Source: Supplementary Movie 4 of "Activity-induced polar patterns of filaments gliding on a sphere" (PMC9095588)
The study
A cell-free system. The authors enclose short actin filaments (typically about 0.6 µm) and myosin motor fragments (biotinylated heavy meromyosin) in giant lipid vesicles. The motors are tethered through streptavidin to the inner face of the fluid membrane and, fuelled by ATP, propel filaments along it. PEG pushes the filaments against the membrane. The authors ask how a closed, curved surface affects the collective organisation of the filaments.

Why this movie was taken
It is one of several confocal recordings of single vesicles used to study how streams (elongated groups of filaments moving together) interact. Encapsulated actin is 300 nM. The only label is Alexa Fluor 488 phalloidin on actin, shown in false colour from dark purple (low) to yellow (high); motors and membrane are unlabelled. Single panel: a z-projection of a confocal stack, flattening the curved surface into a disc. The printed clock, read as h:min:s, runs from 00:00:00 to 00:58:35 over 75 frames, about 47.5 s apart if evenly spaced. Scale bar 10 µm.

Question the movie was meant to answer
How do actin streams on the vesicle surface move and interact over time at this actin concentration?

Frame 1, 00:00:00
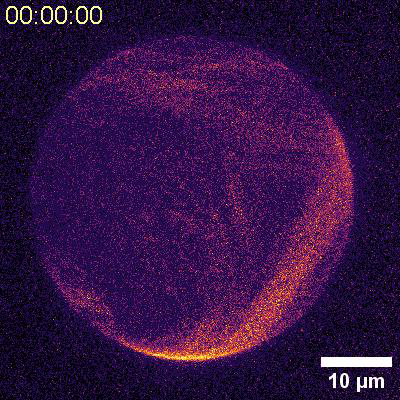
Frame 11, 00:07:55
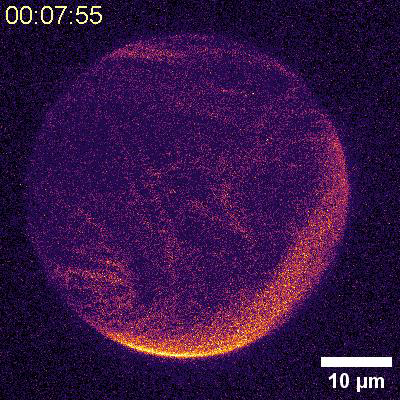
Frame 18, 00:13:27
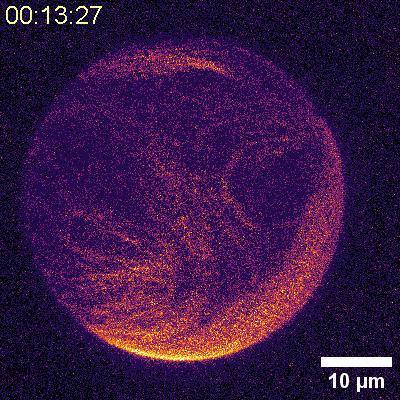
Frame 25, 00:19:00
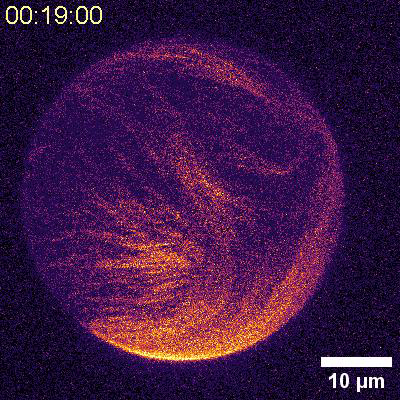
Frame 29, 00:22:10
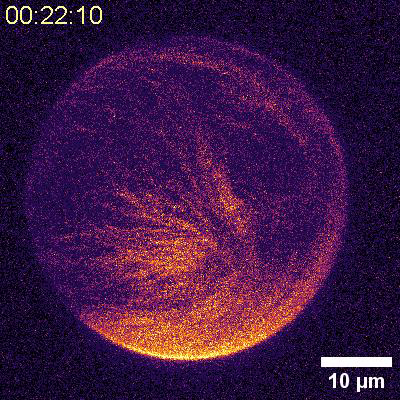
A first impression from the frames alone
The fan is born with a hooked front, before it visibly meets the central stream. Seen: by about 4:45 the patch already contains a small arch, convex toward the vesicle's middle, and at 6-8 min its streaks still bend over toward the pole. The central stream is then faint and several micrometres away. The notes date the 180° turn from about 15 min and link it to collision with the crossing stream. Inference: the +1/2-like turn may come from the fan's own emergence, for example filaments curling off the rim or a defect pair created there, and the later collision may only stabilise it.

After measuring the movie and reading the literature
Hooked stream front exists before the central collision
In the one vesicle filmed to show two actin streams jamming, the advancing stream already has a bent-over, hook-shaped front from the first minutes, about 6-8 µm short of the stream it later meets, but the film starts too late to show how the hook arose.

First, what limits the claim: it rests on one vesicle, the birth of the hook was not filmed, filament direction could not be measured, and the defect test also scores a free, tapered stream head in Movie 2 as positive.

The paper presents this vesicle as two actin streams that collide and jam, leaving a 180-degree turn, a +1/2 defect, that does not resolve. The first reader saw that the front looked hooked before that meeting.

The hook is there. Raw frames show an arch at frame 7 and bent streaks afterwards. On the unprojected sphere it is an inverted U, with an arched head already in frames 1-3. The central stream is then a faint ridge 6-8 µm ahead, across darker membrane, and still 4-5 µm away at frames 13-16.

Whether it is already a full +1/2 turn is only partly supported. A +1/2 template beats random places in 5 of 5 windows before frame 16, but a stricter version needing both nose and tail passes in 3 of 5. Synthetic images separate a hook from a straight rounded patch, and Movie 8's accepted defect is detected in 3 of 3 windows; Movie 2's failure means the visible arch, not the score, carries the observation.

The cause is untested. My preferred reading is that the front had already met the bright bottom band and was turning along it, with the central stream forming later outside the turn. The lower leg is brighter than the gap ahead in 9 of 9 frames by median, but its minimum falls near gap level in 5 of 9, so the connection is clear only on average. The front's slow advance, about 16 nm/s against 40-50 nm/s for free streams, fits hindrance but includes vesicle rotation. Self-curling at emergence remains possible. Movie 3, the only other collision I could test, speaks against it as a rule: no turn before contact, a clear one after. The remaining movies opened (5, 6, 8) do not show a front being born.

The paper does not discuss this early stage. Fig. 3c's '0 min' matches movie frames 17-18, so it omits about 13 minutes in which the hook was present, and marks the defect only from 10 min later. Figs. 2d and 5 show jammed vesicles without their history. The result is a modest correction to timing, and perhaps to the partner, in one vesicle; it does not overturn the collision mechanism. Original z-stacks, earlier frames and sparse labelled filaments would decide it.

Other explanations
1. The stream's own emergence (curling off the rim, defect pair), no partner: about 20%. For: 6-8 µm of dark membrane ahead; leg link not firm. Against: hook present at frame 1, no birth seen; Movie 3's front is straight before contact; no persistent -1/2 partner, though maps are too noisy to exclude one.
2. Dim central filaments already deflect the front: about 20%. For: faint concentric arcs at frames 6-8. Against: none distinguishable within about 15 deg at frames 1-3.
3. Overlay of near and far membrane, or a tapered/rounded patch edge scored as a turn: about 15%. For: flat projection; Movie 2's free head scores positive; strict test fails at f3-5. Against: legs stay together and sharpen on tip alignment; synthetic straight patch median 0.17; a visible arch at frame 7.

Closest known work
Nearest, opened: PMC9095588 (source). Same vesicle and same turn; it places the defect after a two-stream collision. Left as new: in this one vesicle the hook precedes the visible meeting with the central stream.
PMC9894751 (opened, passages): half-integer defects in a passive, flat actin nematic funnel and turn gliding microtubules; defects come first there too, but in the passive layer, not in a stream's own front.
PMC7749307 (opened; keywords returned only reference-list text), PMC5489493 and PMC8668962 (abstracts only): polar/nematic patterns, stream seeding, simulated vesicles; no early hooked front in what I read. The PNAS 2021 lipid-bilayer paper cited by the source was not found.

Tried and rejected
Measurements against or failing: Movie 2 free head scores +1/2, so neither winding nor template proves a turn; strict template fails at f3-5 and f16-20, borderline at f6-9; Movie 3 shows no hook before contact; leg minima reach gap level in 5 of 9 frames, so 'unbroken link to the band' was withdrawn. Single-frame winding maps too noisy to track a charge or find a -1/2 partner. Texture correlation for direction inconsistent between lags. Gradient orientation responded to edges. First disc fit drifted, replaced by ray fit. Colormap inversion fitted poorly, mean RGB used; intensities are relative. Tips in other movies were placed by eye; those movies were not unprojected, unlike the main one. Folder other7 was mislabelled Movie 7 in my first report; it is Movie 5.

